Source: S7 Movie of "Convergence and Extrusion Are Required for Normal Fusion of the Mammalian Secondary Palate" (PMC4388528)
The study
The authors film explants of the mouse embryonic secondary palate to see what cells do when the two palatal shelves meet and join, and test the role of actomyosin in it. Where the shelves meet, their covering epithelia form a shared medial epithelial seam (MES), with mesenchyme on either side.

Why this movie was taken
It is part of the description of filamentous actin in untreated explants. Recently adhered E14.5 shelves from a Lifeact-mRFPruby transgenic mouse were cultured oral surface down at 37°C. All cells express Lifeact-mRFPruby, which binds filamentous actin (shown in grey; brighter means more signal). One view of the anterior palate, spinning disk confocal, a single deep optical plane (Z4, 20 µm from the oral surface); a companion movie shows the oral surface. Images every 10 min for 7 h 40 min; clock at lower right (h:min:s). Scale bar 20 µm. Coloured arrows in some frames were added by the authors.

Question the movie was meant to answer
How is filamentous actin distributed in and around the seam at this depth, and how do it and the seam's cells behave over time?

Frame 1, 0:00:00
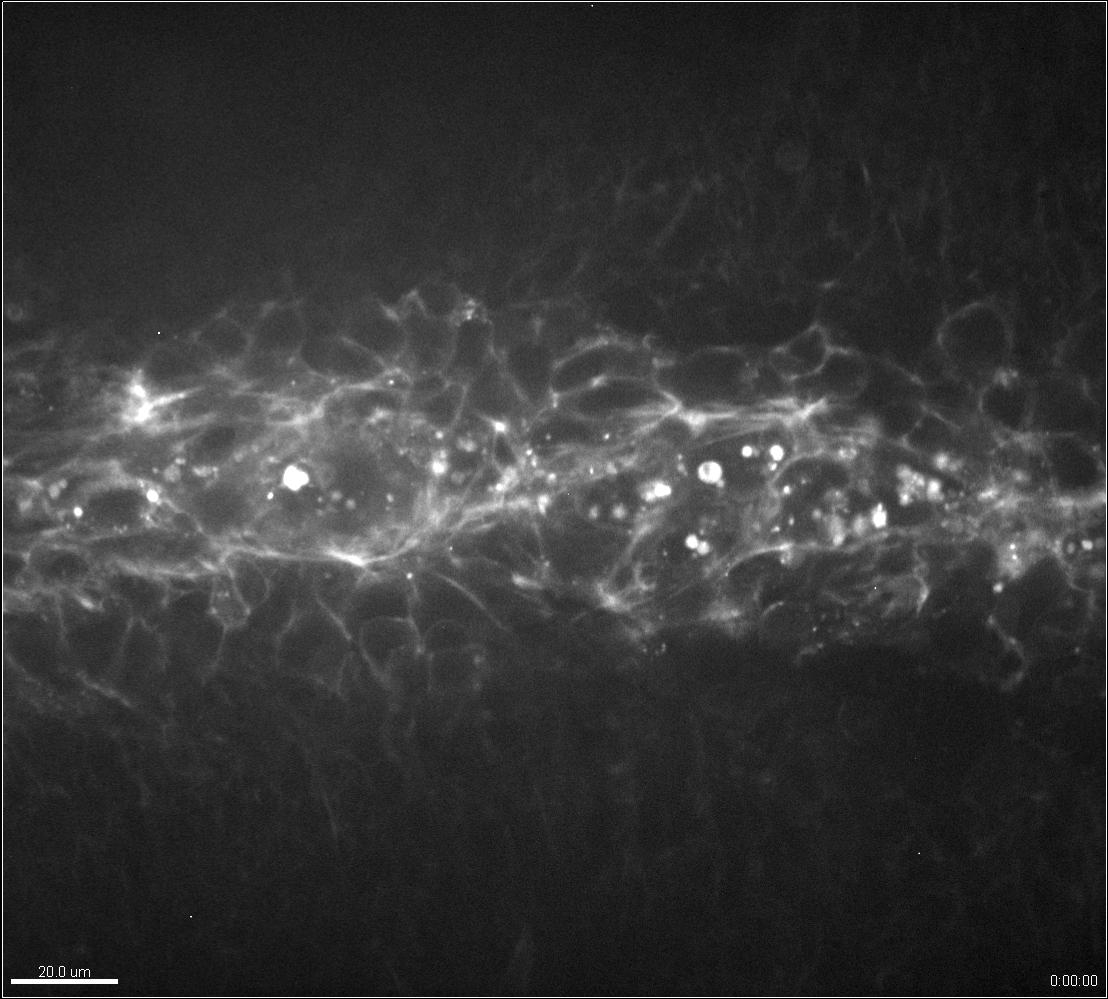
The secondary palate is fusing here. Two shelves have just adhered, and the epithelia between them must be removed before the mesenchyme on either side can become continuous. Other work on palate fusion implicates cell death, migration and extrusion in clearing the seam, with actomyosin contractility supporting the migration (PMC9188751). Lifeact reports where filamentous actin lies, though not myosin or tension, so this movie can show whether actin structures persist, shorten or move along with the cells.

At the start the epithelium is still about 65 µm across and several cells thick. Cortical actin outlines rounded or polygonal cells along both outer sides. Much denser actin forms long bundles on either side of the core, meeting at bright foci, and the authors' inner arrowheads follow them. They are probably the actin cables of the two shelves' leading edges, not yet merged into one seam. One bundle curves beneath a large, weakly outlined area, perhaps a flattened periderm cell caught between the shelves or a group of cells whose borders are out of plane. Bright round bodies cluster between the bundles and may be blebs or fragments of dying cells, but Lifeact alone cannot establish death. The mesenchyme shows only faint, thin actin strands. The bundles look like contractile cables, but one frame cannot show contraction.

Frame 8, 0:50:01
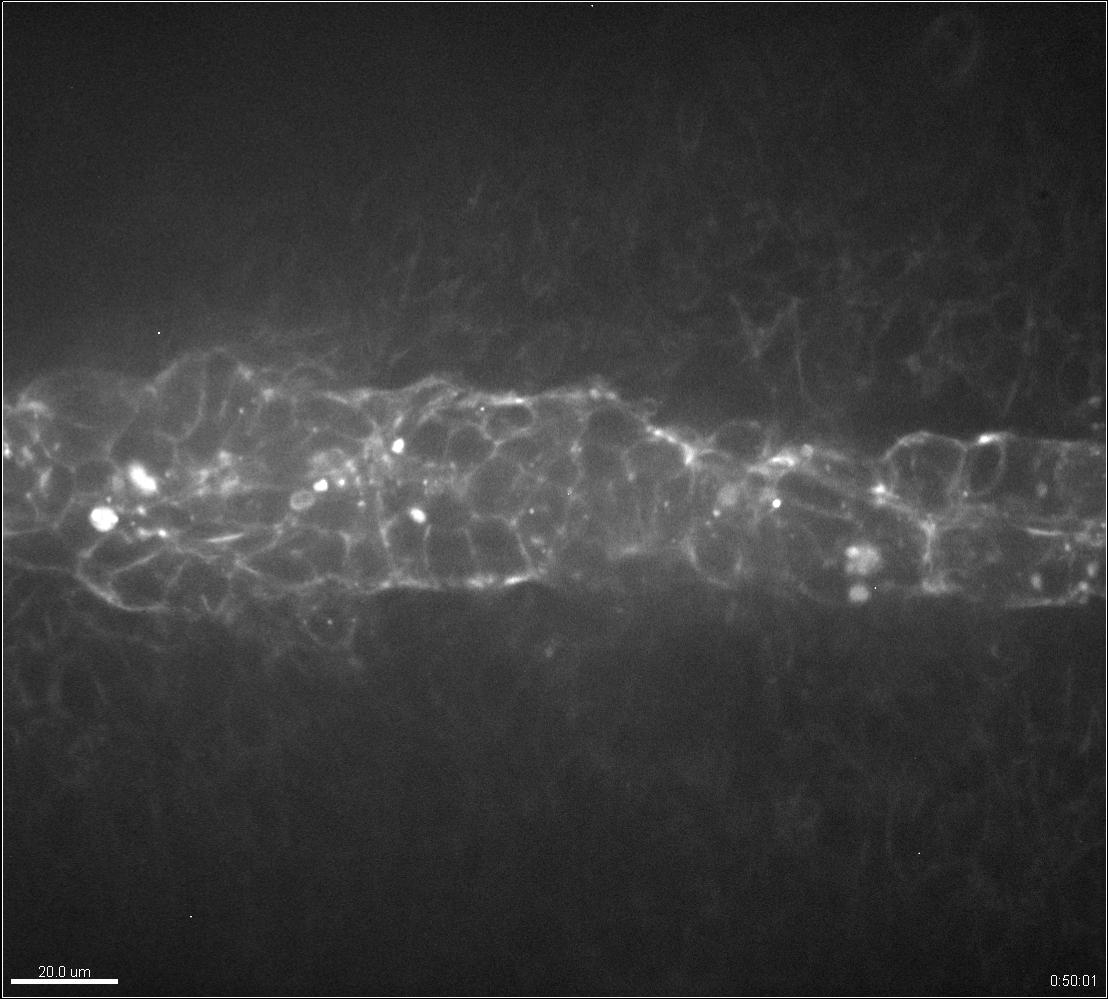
The seam at this depth is becoming a narrower, more compact epithelium, going from roughly 65 to 40 µm across in its broad part, while its actin is seen less as core bundles and more at cell borders and the outer margins. The core network fades gradually: most of it is still present at 0:20 and most is gone by 0:50. The curved bundle shortens and thins to a faint remnant, and small polygonal cells now occupy the region it enclosed. Smooth actin-rich edges, visible by 20 minutes, now line stretches of the boundary with the mesenchyme, where cortical actomyosin could hold the seam together as cells pack or intercalate.

Much of this change is tissue passing through the plane. In a companion movie of the same explant at 5 µm depth, the core network seen here at 0:00, with its flanking cells, is in focus at 0:40. The bundles have therefore not simply disassembled; the epithelium has moved toward the oral surface, or the whole explant has shifted, and this plane now samples deeper tissue. Narrowing here mixes real convergence with that change of level. The bright bodies are fewer and change within 10 minutes, which fits debris being moved or cleared, but does not show cells dying or extruding.

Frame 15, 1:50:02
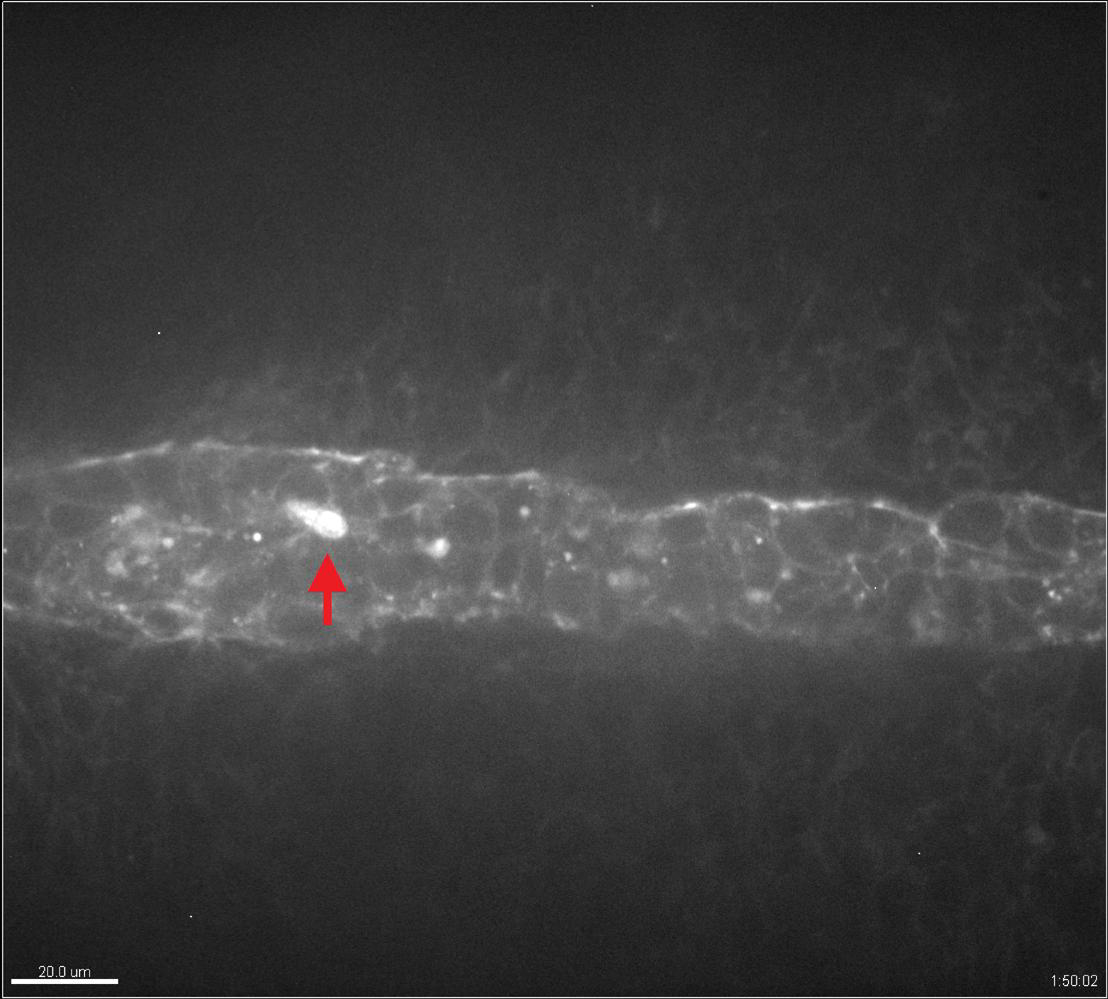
A seam cell, or a tight group of cells, is now gathering dense filamentous actin in the middle of the epithelium. A small lobed focus persists there until about 1:20, then more than doubles in area by 1:30 into the body marked by the authors. It first lies across the seam, rounds up by 1:40 beside a curved cell outline, and by 1:50 is about 13 µm long and stretched along the seam. Growth and reshaping within one place fit local actomyosin contraction squeezing a cell, probably before extrusion, better than passive debris. Death, or material arriving from another depth, remains possible, and no exit is visible yet. A neighbouring bright cluster instead breaks up into dimmer rounded bodies, as dying fragments might.

Meanwhile the seam narrows modestly, to about 36 µm in its broad part. One margin's bulging cell edges become a smoother, longer actin line, suggesting tension, while the opposite margin stays patchy. Interior borders and mesenchymal strands lose contrast while the mesenchyme's overall signal rises slightly, so some of that loss is probably focus or scattered light.

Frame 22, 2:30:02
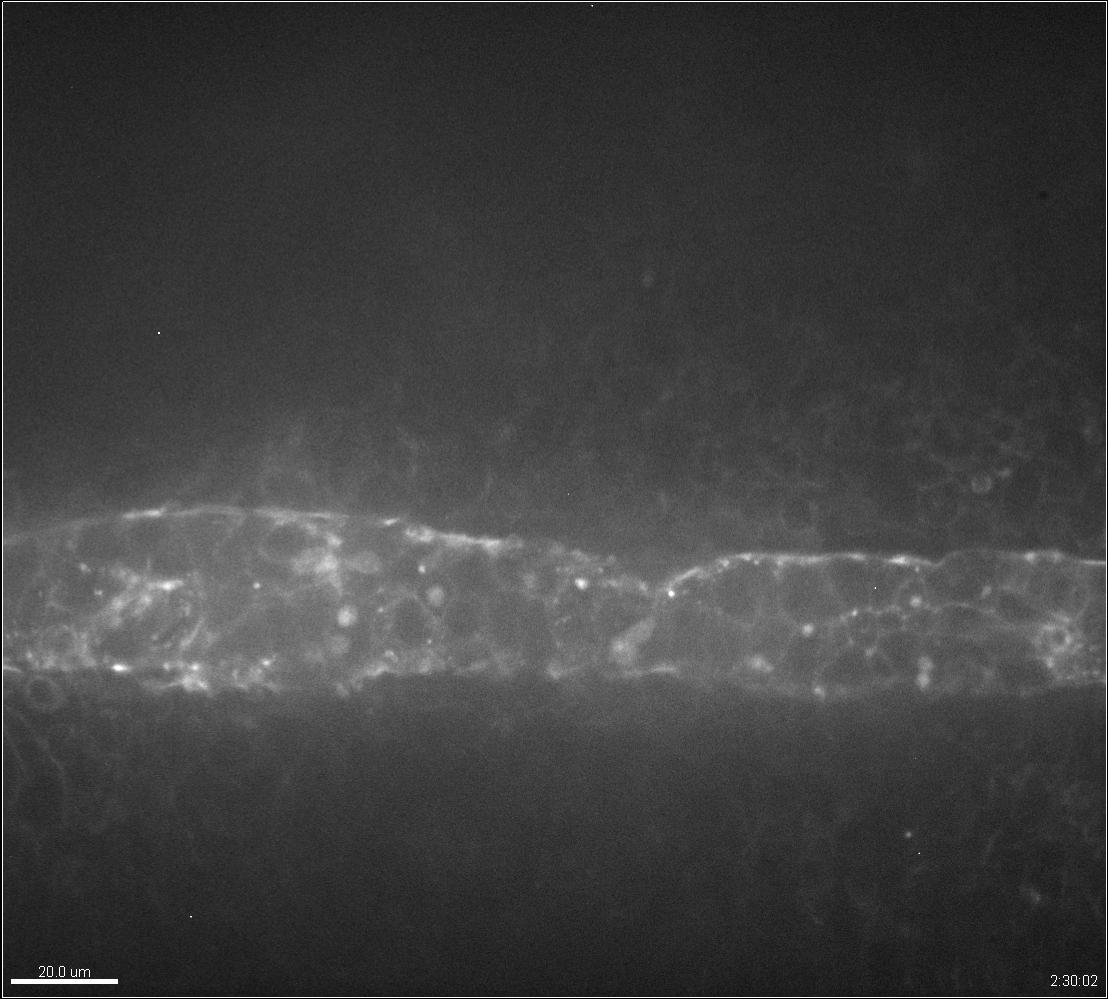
The gathered actin body is lost from this plane, as expected if its cell is leaving the seam. It turns lobed by 2:00 and compact by 2:10, then collapses to a faint patch by 2:20; at 2:30 that patch is spiky, with dim round bodies near it. The companion movie of this explant at 5 µm depth supports an exit toward the oral surface. There the authors mark an extrusion site that has come within about 6 µm of this position by 2:10, and an elongated bright body appears nearby at 2:20, as this one fades. The two bodies are not proven to be the same cell. Extrusion and death are not alternatives, because in other work most extrusion in the fusing palate depends on apoptosis (PMC9188751). A smaller round body nearby keeps its signal until 2:20, so general dimming does not explain the loss.

The seam also narrows unevenly: its broad part goes from about 35 to 32 µm, and a waist deepens from roughly 22 to 15 µm where one actin-lined margin dips inward, while the stretch beyond it barely changes. Local tension or cell loss could produce such a waist. Both margins shift together, so that movement is largely drift. A new tight cluster of actin-rich outlines farther along the seam may be another gathering site.

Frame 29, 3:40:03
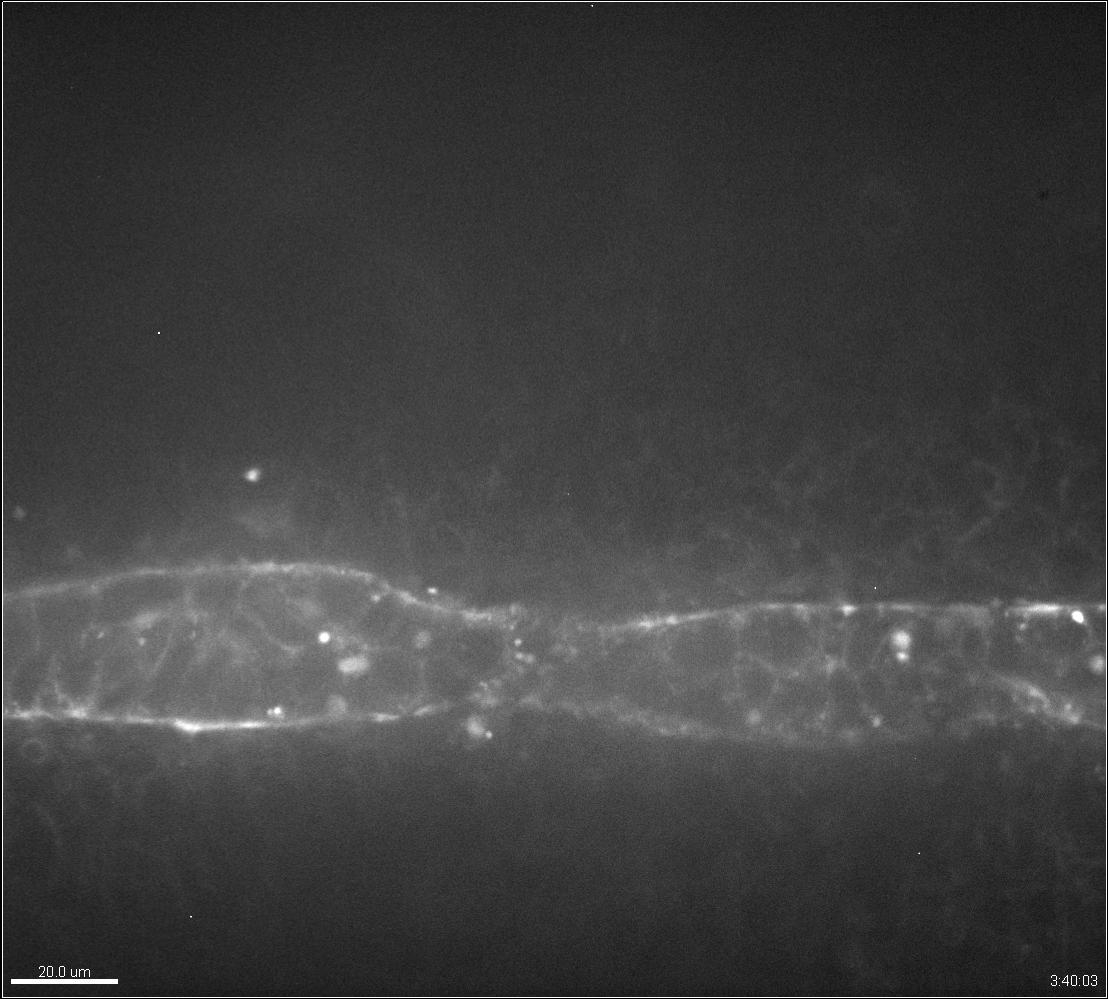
The seam is sorting into broader stretches separated by a pinch, with actin concentrating along its edges. The margin that had been patchy condenses into a nearly continuous, thick actin line by 3:20, while tangled core bundles fade and thin borders of larger cells appear. Both margins of the broad part are now smooth and taut-looking, as expected of contractile cables, though myosin and tension are not seen.

The sharp notch flattens by about 3:00. By 3:40 a pinch lies some 20 µm nearer the broad part, where the margins converge and actin puncta cross the seam. It remains roughly 16 µm wide, so the seam is reshaped rather than broken; cell rearrangement or changing depth could cause this.

Two bright round bodies persist for about an hour and later appear fragmented, probably corpses retained in the epithelium rather than extruded promptly. The suspected new gathering site instead spreads into an oblique band, weakening that idea. Bright bodies just outside the seam have unknown origin.

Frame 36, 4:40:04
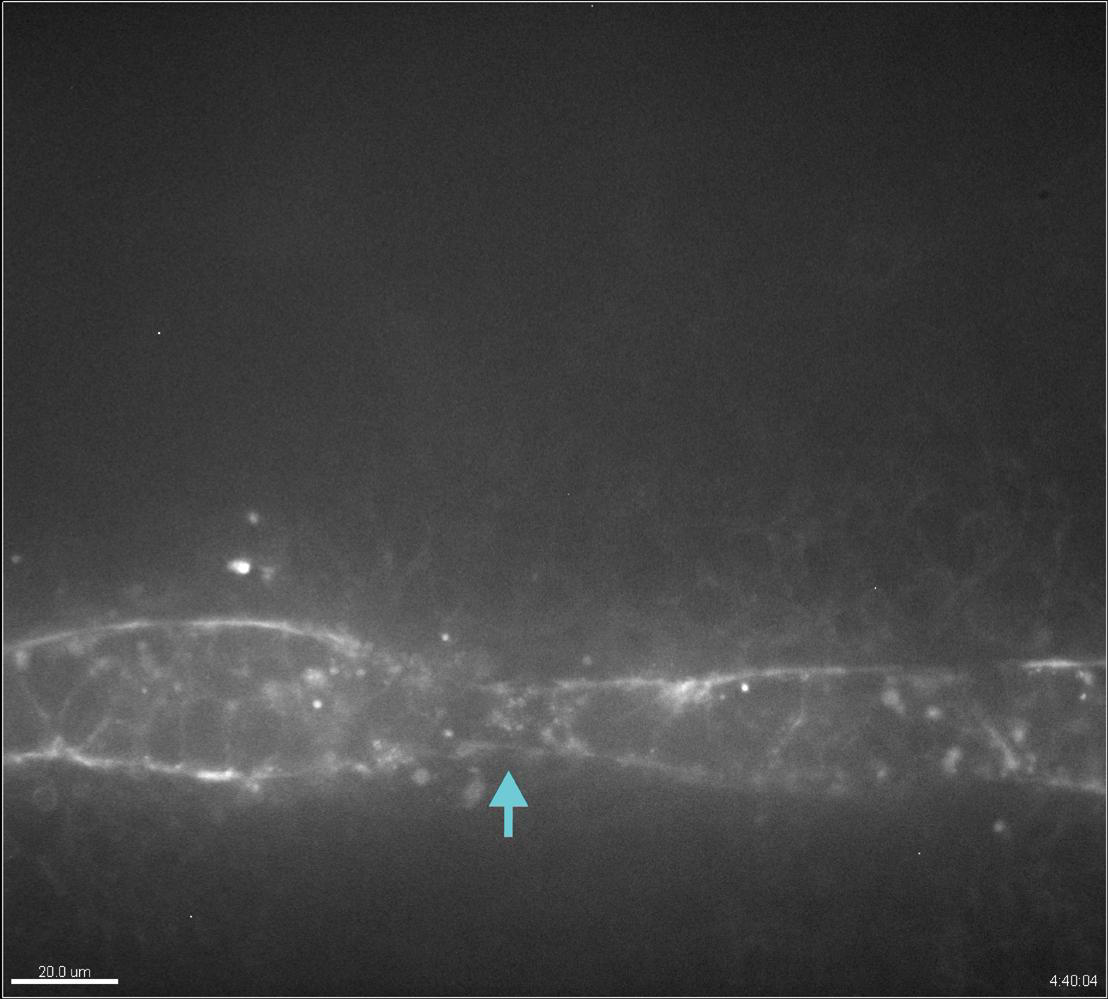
The seam is weakening at the pinch and may be starting to break there. The waist narrows from about 16 to 12 µm, more than the neighbouring stretches do (the broad part stays near 29 µm). Its marginal actin also loses continuity: on the broad side both cables now fade short of the neck, leaving actin puncta and short strands, which the authors mark from 4:00. In contrast, the broad part keeps taut edges and thin borders running across the seam between elongated cells. Cells are probably pulling away from the neck into the flanking stretches, though death or loss to another depth would also thin it. A faint actin line still spans the neck, so a complete break is not shown. Farther along, the cable on one margin of the next stretch is interrupted too, a possible second weak point.

Beyond the neck, a dense actin node forms at one margin from about 4:00 and persists with strands radiating from it, perhaps a local contraction site. Bright bodies linger within the seam. Another, in the mesenchyme just outside the broad part from 3:50, appears paired by 4:20, suggesting debris whose origin remains unseen.

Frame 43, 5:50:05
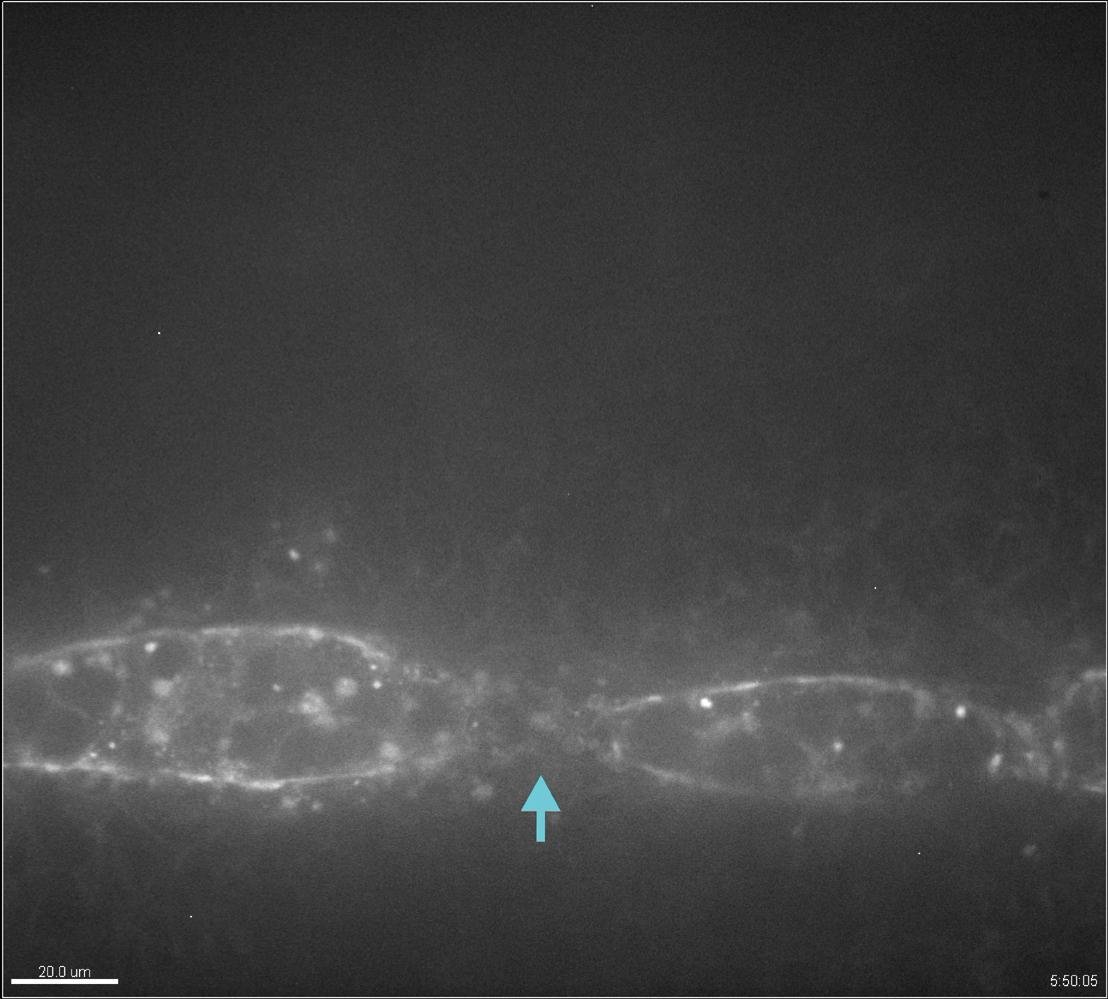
The seam breaks at the pinch in this plane, so the epithelium now appears here as separate islands. The last actin line spanning the neck shortens by about 5:10, leaving puncta and short strands until 5:40; by 5:50 only dim round bodies lie in a gap of a little over 20 µm. The far segment's marginal actin tapers and nearly closes around its end, while the broad segment's end stays ragged. The break does not reach the oral side: in the companion movie of the same explant at 5 µm depth, the seam runs unbroken above this gap. The islands are therefore deep parts of one epithelium, with an opening between them. Other work also finds that the seam clears by small breaks that widen into trails and islands (PMC9188751).

Both segments keep their widths (near 28 and 21 µm), and the far tip draws back only a few micrometres beyond drift. This fits neck rupture with cells retracting to either side, or toward the connected epithelium above, where a contractile margin would hold them together; local death remains possible. The actin node disperses by 5:30 as its margin smooths, so it was transient. At the far segment's other end, the second pinch is tightening.

Round bodies persist inside the broad island. The bright mesenchymal body fragments at 4:50 and dims after 5:10, as debris being cleared might, but no engulfing cell is resolved.

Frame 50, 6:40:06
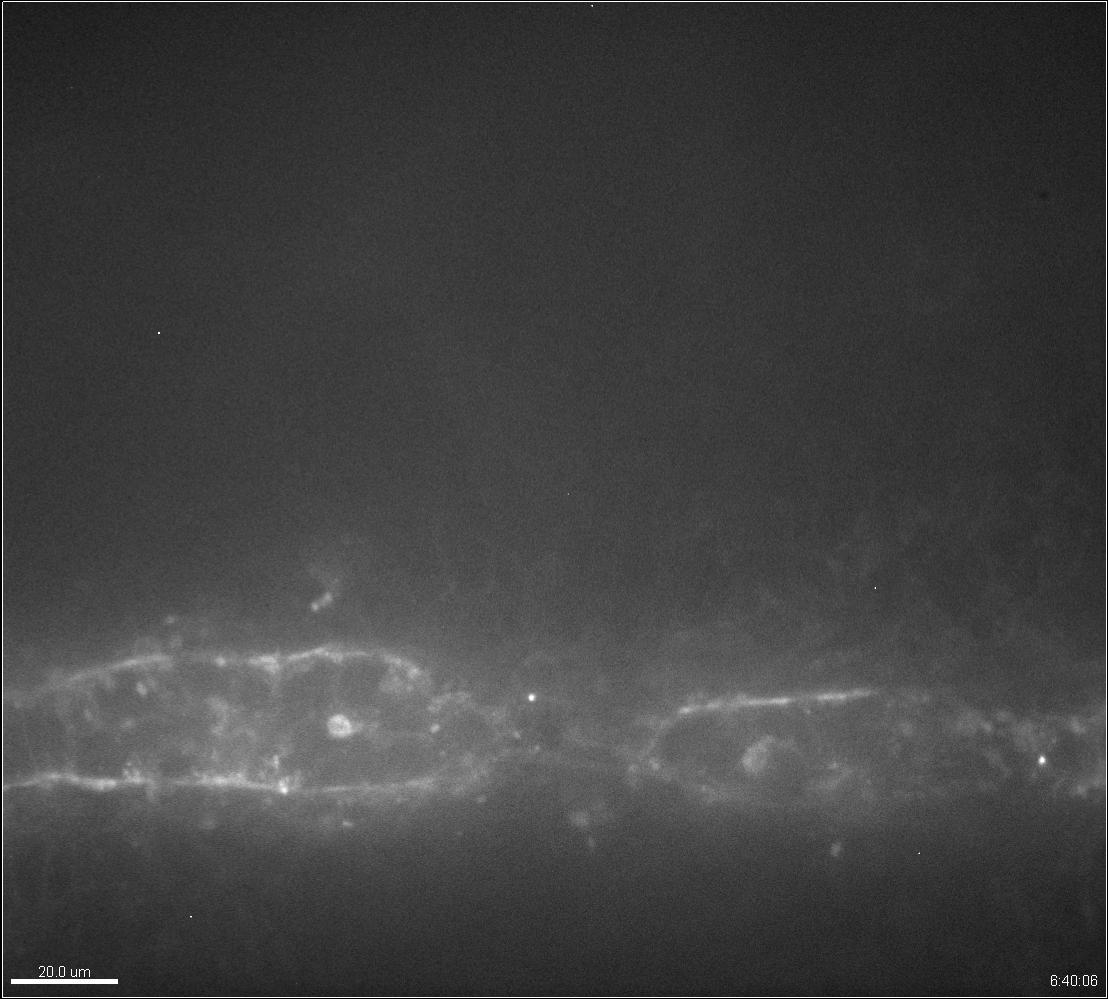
The break in the deep seam persists, and the neck does not reseal in this plane. The authors mark both islands' actin margins and the gap at 6:00. The gap widens only slightly, from about 22 to 26 µm, and the far tip retreats only about 3 µm beyond drift, so there is no strong recoil. The broad island narrows from about 28 to 26 µm between thick actin margins, and its ragged end starts to taper around a faint, cell-like outline. Marginal contraction could compact it, though cell loss or a depth shift could too.

The far island keeps a bright, straighter cable along one margin while the opposite one fades, and beyond it the second pinch dissolves into puncta, perhaps another break.

A lobed body in the broad island becomes compact and round by 6:40, and another brightens in the far island from 6:10, consistent with dying cells trapped there. The mesenchymal cluster brightens again at 6:00–6:10 before fragmenting and fading, so its earlier dimming was not simple clearance; movement through focus may explain it.

